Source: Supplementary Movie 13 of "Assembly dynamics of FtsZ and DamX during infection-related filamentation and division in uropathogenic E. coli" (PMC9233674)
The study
During infection of bladder cells, some uropathogenic E. coli stop dividing and grow into long filaments. The authors infect cultured human bladder epithelial cells with strain UTI89, expose them to human urine, collect the bacteria that come out, and film them with fluorescent tags on the cell division-associated proteins FtsZ or DamX.

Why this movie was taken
It follows DamX in a live filament (a cell of about 8 µm or more) collected after infection and placed on an LB agarose pad at 37 °C, without bladder cells. The UTI89 bacteria carry plasmid pDD7, which makes mEos3.2-DamX after induction with anhydrotetracycline; their own DamX is also present. Left panel: apparently mEos3.2-DamX fluorescence (green state, shown in grey; brighter means more tagged DamX). Right panel: the same field in bright field, showing cell outlines. Wide-field time-lapse; the printed clock runs from 0 to 120 min over 13 frames, so about 10 min apart. Scale bar 10 µm.

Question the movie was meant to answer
Where is DamX in the filament over time, and how does its distribution relate to what the cell does?

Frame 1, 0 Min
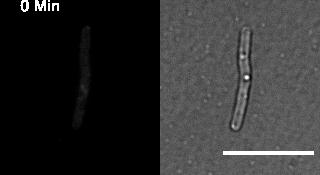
This filament is a single UTI89 cell that has kept elongating without dividing, and the movie asks whether and where it rebuilds division sites now that it has left the infection for rich medium. In E. coli, FtsZ normally assembles a ring at mid-cell and recruits the machinery that builds the septum. DamX is an inner-membrane division protein whose periplasmic SPOR domain binds glycan strands stripped of their peptide side chains, which are abundant where septal wall is being remodelled [PMC6895207], so a sharp DamX band would suggest active septation. DamX also has a second side: other work shows that excess DamX makes UTI89 filament and that a damX deletion mutant does not filament during infection [PMC4981707]. The tagged copy here adds to the native protein, so it could itself influence division.

At the start the cell is about 11 µm long, several times a usual rod, with no clear constriction in its outline. DamX is faint and spread along the whole length, as expected for a protein dispersed in the membrane, with only slightly brighter, irregular patches just to one side of mid-cell. Those could be an early assembly, but one frame cannot establish it. The refractile spots at the middle bend and about a quarter of the way from one pole are of unknown nature, perhaps inclusions or surface debris; no DamX has gathered at either, so they are not evidence of septa.

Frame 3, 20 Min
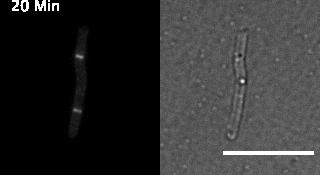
The filament has assembled two division-type sites at once: DamX, still dispersed at 10 min, forms two sharp bands across the cell by 20 min. Each sits about a quarter of the length from a pole, marking off polar segments of roughly 3 µm and a central one of about 6 µm, while the exact middle has none. In filaments of this length, other work shows that Min oscillation can split into a multi-node pattern that frees the quarter positions for FtsZ. That, together with gaps between nucleoids, probably sets these sites, though neither is visible here. Because DamX arrives late, FtsZ rings probably already stood there.

The cell lengthened only modestly, to about 12 µm, and shows no clear constriction, although the bright-field focus has changed, so neither band yet proves active septation. The patches seen earlier near mid-cell were not precursors: they faded, and the bands formed elsewhere. One band coincides with a pre-existing refractile spot, but the other does not, so the spot is probably incidental.

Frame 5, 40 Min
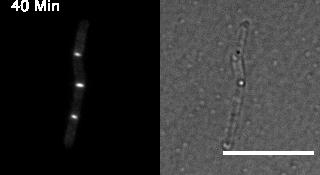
The filament adds a third division-type site at its exact middle while its two quarter sites mature. At 30 min DamX marks only the quarter bands, now much brighter; by 40 min a strong central band splits the roughly 14 µm cell into four near-equal parts of about 3.5–4 µm, close to normal rod size. The centre therefore lagged by about 20 min, perhaps because nucleoid segregation or local Min inhibition released it later.

The quarter bands have also shortened from side to side, from about 0.8–0.9 µm at 20 min to under 0.6 µm, whereas the new central one is still nearly 0.8 µm across in a cell roughly 1.1 µm wide. That suggests the older rings are closing inward, as DamX gathers on freshly processed septal glycan, though bright field is too defocused to confirm constriction. The tagged DamX evidently does not stop sites forming here.

The cell has grown about 15% in 20 min, slow for LB, so it is probably still recovering. Two sites now lie near refractile spots, but the regular spacing still favours internal positioning.

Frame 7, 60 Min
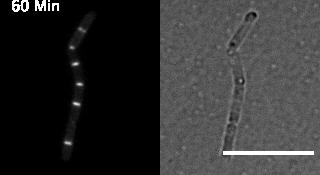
The filament is resolving into rod-length daughters: its two oldest division sites are finishing while each prospective daughter starts the next one. At 50 min, four faint full-width DamX bands appear midway along the four segments; by 60 min they are strong, leaving about 2 µm between neighbouring sites. The bands therefore arise by repeated halving, probably as nucleoids segregate and Min patterns reset within each compartment.

One quarter site, already dimming at 50 min, has lost its DamX band, and the outline is notched there. At the other, DamX has shrunk to a small spot where the polar daughter now pivots at a sharp kink. This supports the earlier inference of inward closure: DamX probably leaves as processed septal glycan is used up, and may be recycled into the newer bands. Complete separation is not proven. The younger central site remains bright but has narrowed slightly.

Total length has reached about 17 µm, roughly 20% more in 20 min, so division proceeds alongside continued growth.

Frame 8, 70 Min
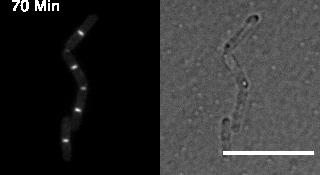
The first daughter has now come free. The polar cell whose division site had lost its DamX band by 60 min has slipped sideways and lies alongside its neighbour, with a distinct new pole on each. This settles the separation left open in the last note, and shows DamX leaving before the cells visibly part. Continued elongation of the row against the agarose probably pushed the cells past each other once the last wall links were cut, likely by septal amidases.

At the other quarter site, DamX has faded to a trace and the kink is sharper, so septation there is probably complete, though the new poles still touch. The central site is following: its band is dimmer and shorter, and the cells now bend there. It fades about 30 min after appearing, much as the first quarter site did.

Each unit, now about 4.4–5.1 µm long, keeps one bright mid-cell band, slightly shortened in several, which suggests early closure. DamX remains dim at the new poles, so it marks active septa rather than finished ones.

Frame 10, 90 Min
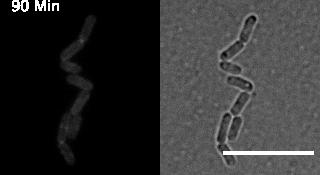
The filament has nearly finished resolving into eight rods, and its backlog of divisions is almost cleared. Each of the four units has now divided or nearly divided at its mid-cell DamX band, giving rods of about 2.5–3.5 µm outlined in bright field. One inner pair has visibly parted, while several sisters still touch at kinks.

The second-round septa closed slightly out of step. At 80 min DamX had shrunk to small spots in three units, while the end unit's band was still bright and wider; by 90 min only faint traces remain, at that junction and in the freed polar pair, whose rods still meet end to end, so their separation is not yet proven. These bands lasted roughly 30–40 min, much like the first round.

DamX still fills the cells, no dimmer than before, so bleaching does not explain the loss; it probably disperses into the membrane as septal glycan is processed. Almost no new bands have formed. The exception is the longest rod, the inner one of the freed polar pair, where a faint pair of edge spots at mid-cell may be a new ring starting. Most newborn rods probably must grow and segregate their nucleoids first. Total length is now about 23 µm, so growth continues.

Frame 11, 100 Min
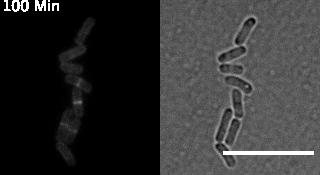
The daughters have begun a third round of site assembly, but no longer in step. DamX has gathered into mid-cell bands in four of the eight rods: sharp in the curved cell and its neighbour at the former filament centre, fainter in the two lying side by side, one of which already hinted at a ring at 90 min. None shows a clear constriction yet. The pause was therefore 10 min at most for the earliest rod, so the cells are cycling rather than merely clearing a backlog.

Size probably contributes. The shortest rods, about 2.7–3.0 µm, have no band, and in two likely sister pairs only the longer sister has one. Yet the end pair, about 3.4–3.5 µm long, has no sharp band although it is slightly longer than two of the banded rods. It came from the unit whose septum closed last, so time since birth, perhaps through nucleoid segregation, may matter too.

At that end junction, the last DamX trace has gone and the poles have swung further apart, supporting DamX dispersal as septation ends. The bands' return also shows that the tagged pool remains usable.

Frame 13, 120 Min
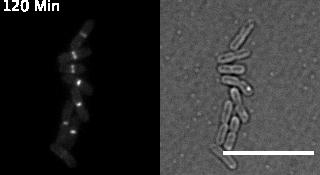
The third round has spread to seven of the eight rods, and the early starters are now deep in septation. In the curved cell and its neighbour, DamX brightens strongly by 110 min, then shrinks from a bar to a compact spot by 120. The two side-by-side rods follow the same course, and bright field shows kinks or waists at these spots. Narrowing from about 0.9–1.0 to 0.4–0.55 µm takes about 20 min after DamX arrives, much as before; complete closure and separation are not yet shown, and in earlier rounds DamX took longer than this to leave.

The end pair gains bands at 110 min, consistent with its late birth. The short rod gains a faint one at the same time, about 10 min after its probable sister; by 120 it is strong, and its paired edge spots suggest a still-open ring seen side-on. The opposite polar rod has no clear band even at 120, only a faint pair of spots near its middle that may be a beginning. It is no shorter than the short rod or the others at the time they started, so length alone does not set timing; nucleoid segregation may contribute.

Across the movie, DamX moves from dispersed to band to closing spot and back, tracking a filament's return to rod-like division despite the extra tagged copy.

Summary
This UTI89 filament returns to rod-like growth by building division sites at regular intervals, and DamX marks each site while its septum forms. At 0–10 min the cell is about 11 µm long and DamX is dispersed along it, as expected for a membrane protein. By 20 min DamX forms bands at both quarter positions, and by 40 min at the middle. Four more appear midway along the segments at 50 min. Each band sharpens, shortens across the cell, fades to a spot and disperses, typically over 30–50 min, probably as its SPOR domain binds and then loses processed septal glycan. The first daughter is free by 70 min, and eight rods are outlined by 90 min, when almost no bands remain. A third round is clear in four rods at 100 min and reaches seven of eight by 110 min; by 120 min several of its septa are narrow. DamX in the cell body does not dim over the movie, so the losses at septa are not bleaching. Total length only doubles over 90 min, so much of the early division partitions length already built.

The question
DamX starts dispersed, gathers into bands at regularly spaced future division sites, narrows as they close and leaves around separation. The movie answers this clearly for location and sequence: 0 min shows dispersal; 20 and 40 min the first three sites; 60 and 70 min band loss, then separation; 90 min eight rods with DamX largely dispersed again; 100–120 min reassembly. Every separation seen occurs at a former band. The answer is partial for function. Neither FtsZ nor septal wall is labelled, bright field is often defocused, and tagged DamX adds to the native protein, so its need for division is untested. This is one filament, filmed after infection, so it cannot show how DamX acts while filaments form.

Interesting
First, the quarter sites precede the middle by about 20 min. A second DamX filament in the same study (Supplementary Movie 14) shows a similar order: two flanking bands by 10 min, a central one only by 40 min. In filamentous cells MinD can alternate between both poles and the centre [PMC4446092], which would free the quarters and inhibit the middle; late central nucleoid segregation could also explain it. The order is clear, but its cause is a guess. Filming MinD, a nucleoid marker and DamX together in many filaments would test it.

Second, new bands appear at 50 min while older ones are still resolving, yet almost none exist at 90 min, apart from a faint possible ring in the longest rod. The filament may have carried enough segregated nucleoids for two rounds, after which newborn rods had to grow. I am fairly sure of the lull, which lasts 10 min or less for the earliest rods, and moderately sure of the reason. DNA and FtsZ labels, with denser sampling, would help.

Third, the rods lose synchrony in the third round: one pair of probable sisters differs by about 10 min and another by 20 min or more, and one polar rod has at most a faint beginning at 120 min. Unequal length, nucleoid state or inherited DamX could contribute. With eight cells, this is tentative. Lineage tracking of many filaments, measuring birth length and DamX content, would separate these.

